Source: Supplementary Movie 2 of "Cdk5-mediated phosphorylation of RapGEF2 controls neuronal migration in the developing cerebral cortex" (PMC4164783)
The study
The authors put DNA into the cortex of living mouse embryos by in utero electroporation to change the level of RapGEF2, an activator (guanine nucleotide exchange factor) of the small GTPase Rap1, and study what it does in young pyramidal neurons.

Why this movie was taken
It is the RapGEF2 knockdown condition; Supplementary Movie 1 is the matching control with empty pSUPER vector. ICR mouse embryos were electroporated at E14 with RapGEF2 shRNA plus a GFP plasmid. At E16 the brains were cut into 300 µm coronal slices, cultured, and filmed by confocal microscopy. Green is GFP, marking electroporated cells; unlabelled tissue is dark. Single panel. Images every 15 min for 13 h according to the caption; the file has 46 frames, fewer than that would give, so the exact time span is unsure. The methods give a ×10 objective for 13 h recordings. No clock, scale bar or region labels are visible in the first and last frames.

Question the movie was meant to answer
How do GFP-labelled cells carrying RapGEF2 shRNA behave in the cortical slice over time, and where, if anywhere, do they go?

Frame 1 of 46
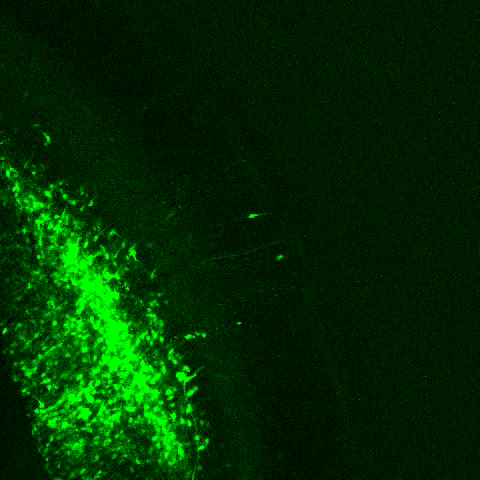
Pyramidal neurons of the dorsal cortex are born from radial glia lining the ventricle. In normal cortex, daughters leave the ventricular zone and pause in the subventricular and lower intermediate zone as multipolar cells with several short, changing processes. They then polarise, forming a leading process toward the pia and a trailing axon, and climb along radial glial fibres to the cortical plate. Rap1 is known from other work to support this switch, through N-cadherin (PMC4844105, PMC4917737), so lowering its activator RapGEF2 tests whether cells can leave the multipolar stage.

Two days after electroporation, the GFP-positive cells are still mostly deep. The unlabelled space beside them is probably the ventricle; weaker, radially aligned cells near it fit progenitors and newborn cells of the ventricular zone. Farther out they crowd into a dense band, probably the multipolar accumulation zone, where short, irregular processes show on cells at its outer edge. Beyond it lie a hazy belt, probably intermediate zone, and then a dark strip with faint radial fibres, probably the cortical plate, ending at a faint line that probably marks the marginal zone or pial surface. That strip is almost empty of labelled cells. Its few isolated bodies include a spindle-shaped cell already close to the outer line, with a thin process pointing to it. The emptiness could reflect stalled cells or an early stage; one frame cannot separate these.

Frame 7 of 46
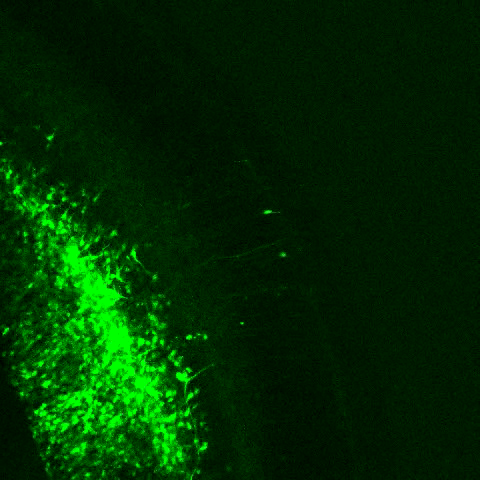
The labelled cells are active, but the population is not advancing: cells at the outer edge of the dense band remodel their processes while most of their bodies stay put. One cell there gradually grows a thin process obliquely, nearly along the band, until its tip meets a small neighbour. Another, lower down, lengthens its outward branch while its body hardly shifts. Actin and microtubule growth can thus still extend neurites. What is mostly missing is conversion of that growth into movement of the soma, which normally needs a stable leading process, adhesion and pulling of the nucleus. A dim cell at the band's edge begins to make this conversion, stretching into a spindle pointing toward the pia and starting to slide outward.

The isolated spindle-shaped cell, deep in the probable cortical plate's outer part, makes it fully, moving outward by about two body lengths. From frame 4 the tip of its leading process stays fixed near the faint outer line, so the soma approaches an anchored tip as the process shortens. That pattern fits somal or terminal translocation, known from other work as the last step below the marginal zone (PMC5410752). Its isolated neighbours only creep. So the slice supports migration; this cell may have polarised before knockdown took hold, or received little shRNA. The stationary band now leans toward stalling, but a normal multipolar pause remains possible.

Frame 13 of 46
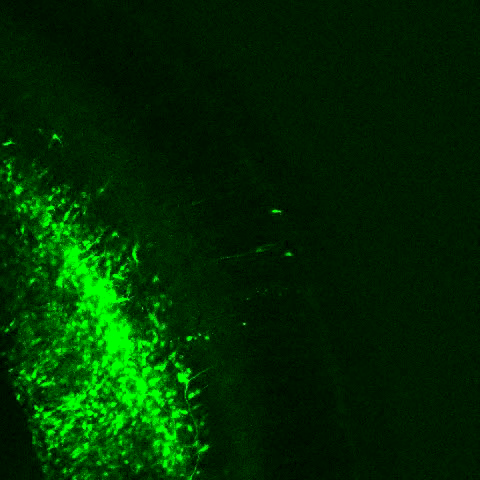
Most of the crowded cells keep extending and withdrawing processes without turning them into outward travel. The cell at the band's outer edge that had grown a long oblique process loses it over the first few frames, and its body ends drawn out in another direction, with little displacement. This is typical of multipolar cells: a neurite forms but is not stabilised as a leading process. The branched cell lower down keeps its outward branch, and a long neurite running along the band below it becomes continuous, yet its soma stays anchored. Weak Rap1 signalling, and so less N-cadherin at the surface, could leave such processes poorly attached, but the movie cannot show this. The exception is the dim spindle cell at the edge, which pulls clear of the band by more than a body length behind its pia-directed process.

The isolated spindle-shaped cell advances about one more body length while its process shortens against a nearly fixed tip, so its soma now lies at the faint outer line. It has probably reached the top of the cortical plate rather than failed on the way. Its nearest neighbour keeps creeping outward. A faint swelling appears on the nearby radial line from about frame 10, perhaps a dim cell using a fibre as a guide or one entering focus. Movement is thus confined to a few cells, while the band's front holds.

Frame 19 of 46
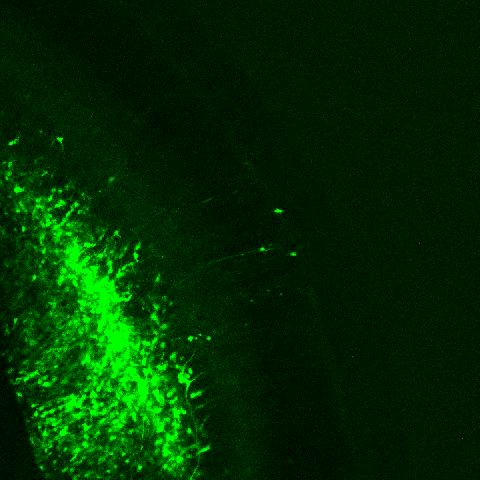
Single cells near the band can move their somata, but the population still does not advance. The dim spindle cell that has separated from the band's edge draws its body outward along its short, pia-directed process by nearly two body lengths, mostly before frame 19, then becomes compact. This fits nucleokinesis, in which the nucleus is pulled into the leading process in steps, and shows that a cell from the band itself can polarise and leave.

Most band-edge cells keep remodelling instead. One curls a process into a loop, then opens it toward a hook. The cell that had lost its oblique process resolves into two stacked bodies, either by division or because two overlapping cells part. In the anchored, branched cluster the long outward branch shortens but persists, while a second, steeper branch grows above it. Several competing processes on one anchored cluster suggest that no single one has been chosen as leader, though normal multipolar cells also do this.

The leading isolated spindle cell almost stops at the faint outer line, where its tip bends sideways along the border and short protrusions appear. A neuron that has arrived under the marginal zone would behave this way. Its neighbour inches outward. The swelling on the fibre becomes compact and brighter and shifts slightly outward, making a fibre-guided cell more likely.

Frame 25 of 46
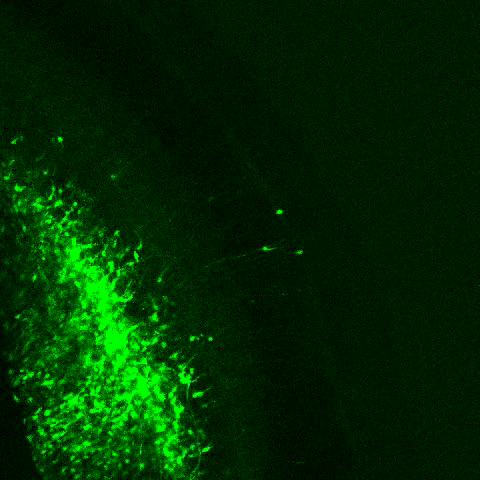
Outward movement is still limited to a few cells while the dense band holds its place, so the stall now spans more than half the recording. Of the isolated cells, the neighbour that had been inching outward is now the fastest, moving nearly one body length and reaching the faint outer line. The former leader, already at that line, draws in its side protrusions and rounds up, almost stationary. Arrest at the top of the cortical plate is the simplest explanation, since labelled cells in the matching control recording also sit still once they reach this border; a resting phase or a loss of polarity remains possible.

The compact swelling on the fibre becomes a spindle with a thin outward tip and edges forward, so it is very probably a bipolar migrating neuron; the line behind it may be its own trailing process rather than only a radial fibre. The dim cell that left the band rests.

Near the band's edge, a cell extends a thin pia-directed process, but its soma barely shifts. The hooked cell keeps its curl in place. A long process running along the band fades over several frames, through retraction or leaving focus. Neurites still form, but somata rarely follow.

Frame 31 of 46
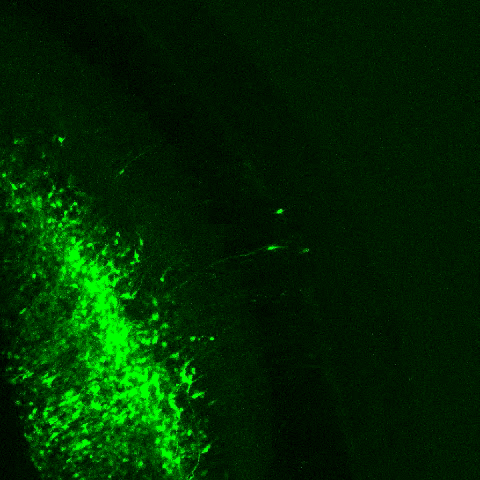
A few cells complete the step that most band cells do not: polarised growth followed by movement of the soma. The dim cell that earlier left the band, compact and nearly still at first, grows a thin pia-directed process by frames 27 to 29; only then does its body stretch into a spindle and jump outward by about a body length by frame 31. The process coming first, then the sudden step after a rest of about ten frames, fits saltatory locomotion, in which the nucleus probably moves along a stabilised leading process.

The fibre-associated neuron moves outward by nearly a body length with its long trailing process still connected, supporting a bipolar neuron with a probable young axon. Of its two isolated companions, the outermost moves nearly a body length and passes the faint outer line while dimming, so it may be entering the marginal zone or the slice surface, or leaving focus. The other stays put at the line and regrows a short outward tip.

Near the band, a cell lengthens and bends its outward process while its rounded soma barely shifts. The branched cluster thickens and curves its upper branch but remains anchored. The band's front still holds, so polarity and movement are possible in this slice yet rare, consistent with a stall but not proof of RapGEF2 dependence.

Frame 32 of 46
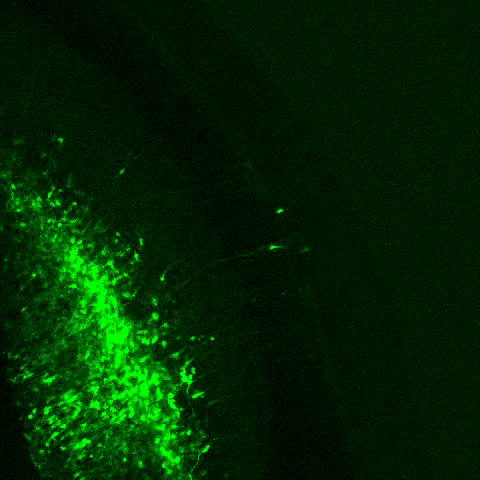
The system hardly changes over this single interval: the band's front holds, and no soma clearly advances. The dim cell that had jumped outward now stays put with its leading process still traceable, and the fibre-associated neuron shifts by much less than a body length. A rest between nuclear steps is typical of saltatory locomotion, so this brief stop does not show a stall.

Process remodelling is slight. In the branched cluster at the band's outer edge, the thin neurite running down along the band can again be followed below the anchored bodies. It follows the course of the longer neurite seen around frames 13 to 22, so it is more probably the same process, partly in focus, than a newly grown one; it could be a young axon, though nothing here identifies it. The rounded cell beyond the band keeps its bent outward process, again without moving its soma. Labelled cells look slightly dimmer across the slice in this frame, so fainter processes need not have retracted.

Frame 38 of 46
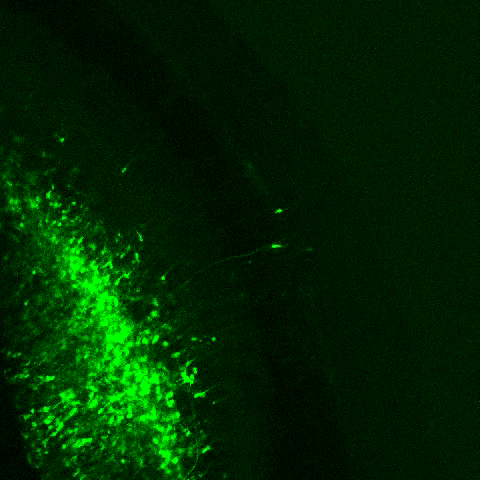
The band's front still holds, and the cells that had moved earlier are now mostly pausing. The fibre-associated neuron advances only a fraction of a body length. Its long, curved trailing process stays continuous back toward the band, so it remains bipolar and probably keeps a young axon. Its companion at the faint outer line does not travel, but its outward tip lengthens past the line, so it is polarised again; a neuron that has arrived often grows its apical process into the marginal zone, and this could be that. The dim outermost cell creeps slightly outward. The cell that jumped earlier shifts little, but its thin pia-directed process is still detectable, so polarity outlasts the nuclear step.

Near the band, the bent outward process of the rounded cell becomes thinner and fainter without its soma following. The branched cluster draws in its upper branches, and the upper part of its long neurite along the band fades late in the interval while a lower stretch remains, as expected if parts leave focus. A neighbouring spindle cell again sends out a thin outward process, longest around frame 37, and another higher along the band stretches outward. New processes keep forming, but polarity probably is not stabilised enough to pull most somata forward.

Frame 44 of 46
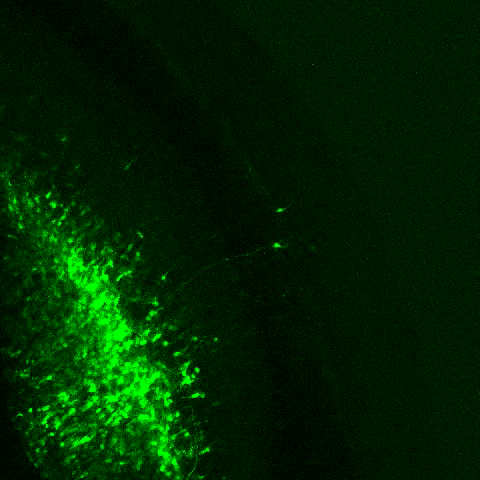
Most of the population is still stalled near the end of the recording: the band's outer front has not advanced, and the few cells beyond it mainly change shape. The fibre-associated neuron nearly stops short of the faint outer line and its soma changes from a spindle to a compact, angular body with short tips, one of them curved outward. Its trailing process still reaches back toward the band, so it has lost streamlined form without losing its axon-like process. Its companion at the line keeps its outward tip and draws its body into a slimmer spindle with almost no travel, so its earlier rounding was not a lasting loss of polarity.

The cell that had jumped creeps outward by about half a body length, dimming while a short leading process remains. At the band's edge, the spindle cell withdraws its outward process while its soma stays put, and the branched cluster reshapes in place; the thin neurite running along the band below it is traceable again by frames 42 to 44. Protrusion machinery still works, but its output rarely becomes sustained migration. The matching control recording, in which many bipolar cells occupy and climb the cortical plate, makes a knockdown effect the likelier reading.

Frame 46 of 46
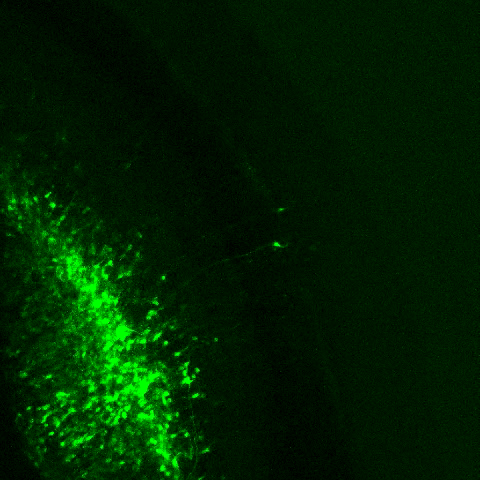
The population ends the recording as it has behaved throughout: cells reshape, but the dense band's outer front does not advance and the probable cortical plate stays almost empty of labelled cells. The fibre-associated neuron keeps its short, curved outward tip and angular body without moving its soma. With its trailing process still traceable, it remains bipolar and is probably re-exploring during a pause. The rounded cell beyond the band loses its remaining short processes and becomes nearly spherical, while the band-edge spindle cell shortens in place.

The thin neurite along the band below the branched cluster remains visible, so its earlier fading was at least partly loss of focus rather than retraction. The jumping cell dims further, so its fate is unclear.

Overall, neurite growth and occasional locomotion are possible, but stable polarity rarely carries somata outward. In the matching control recording many radially aligned bipolar cells already occupy the cortical plate at the start and more reach its outer part. The stall therefore exceeds the pause seen in the control slice and fits weakened RapGEF2–Rap1 signalling at the multipolar stage, although one slice of each, without a rescue, cannot prove the cause.

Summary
Young pyramidal neurons leave the ventricular side of the cortex, pause as multipolar cells, then polarise and climb toward the pia. RapGEF2 activates Rap1, which in other work supports this switch through N-cadherin (PMC4917737). Times below assume 15 min per frame and are approximate, since the file may skip images.

At the start most GFP-positive cells lie deep, crowded in a dense band that is probably the multipolar zone; the dark strip outside it, probably cortical plate, is nearly empty of labelled cells up to a faint outer line that probably marks the marginal zone or pial surface. Over about 11 h (13 h by the caption), cells at the band's edge extend, bend and withdraw processes, but its outer front does not clearly advance. A few cells do travel. An isolated spindle cell, already near the outer line, moves about three body lengths by frame 13 (3 h) as its leading process shortens behind a nearly fixed tip, then stops at the line. Its neighbour creeps outward steadily and crosses the line by frame 31. A neuron with a long trailing process moves between frames 13 and 31 (3 to 7.5 h), then nearly stops. A dim cell leaves the band's edge, travels about four body lengths by frame 19 (4.5 h), rests, and jumps a further body length between frames 29 and 31 (7 to 7.5 h) after growing a pia-directed process.

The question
Most labelled cells go nowhere: they stay in or near the deep band, reshaping processes without moving their somata outward, as comparing frames 1, 13, 31, 38 and 46 shows. Only 2 or 3 detected bodies lie in the outer third of the wall at any time. In the control (Supplementary Movie 1) the outer third holds about 60 of 400 detected bodies at the start and about 85 of 430 by frame 25, many of them radially aligned and bipolar. Crowding makes these counts rough. The difference therefore exists before filming and widens during it. Local tissue shifts stay below about one body length, so the longer single-cell journeys are real. The movies answer the question clearly for the population, partly for single cells, because crowding hides the band's interior and some cells fade. With one slice per condition and no rescue, they support but do not prove that RapGEF2 loss causes the stall.

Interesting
First, a long thin neurite runs along the band beside the anchored branched cluster in frames 13 to 22 and 42 to 46, with fainter stretches between. It may be a young axon, so axon growth might continue while the soma is stalled; Rapgef2-deficient cortex is reported to form axons normally (PMC4844105). Confidence is moderate that it persists, low that it is an axon. Sparse labelling, z-stacks and an axon marker such as Tau-1 would test it.

Second, the leading isolated cell stops at the faint outer line, as control cells there do. Its shortening process with a fixed tip resembles terminal translocation, the final step under the marginal zone (PMC5410752). It probably arrived rather than stalled, so the block seems to lie at leaving the multipolar zone, not in later migration. Confidence is moderate, with very few cells. Nuclear staining and a marginal-zone marker such as Reelin after filming would test it.

Third, a few cells move while most stall. They may have received less shRNA or polarised before knockdown; other work also suggests that glia-guided locomotion does not need Rap1 whereas the multipolar-to-bipolar switch does (PMC4917737), so any cell past the switch could continue. Heterogeneity is clear; its cause is a guess. Staining tracked cells for RapGEF2, and adding shRNA-resistant RapGEF2, would separate these.

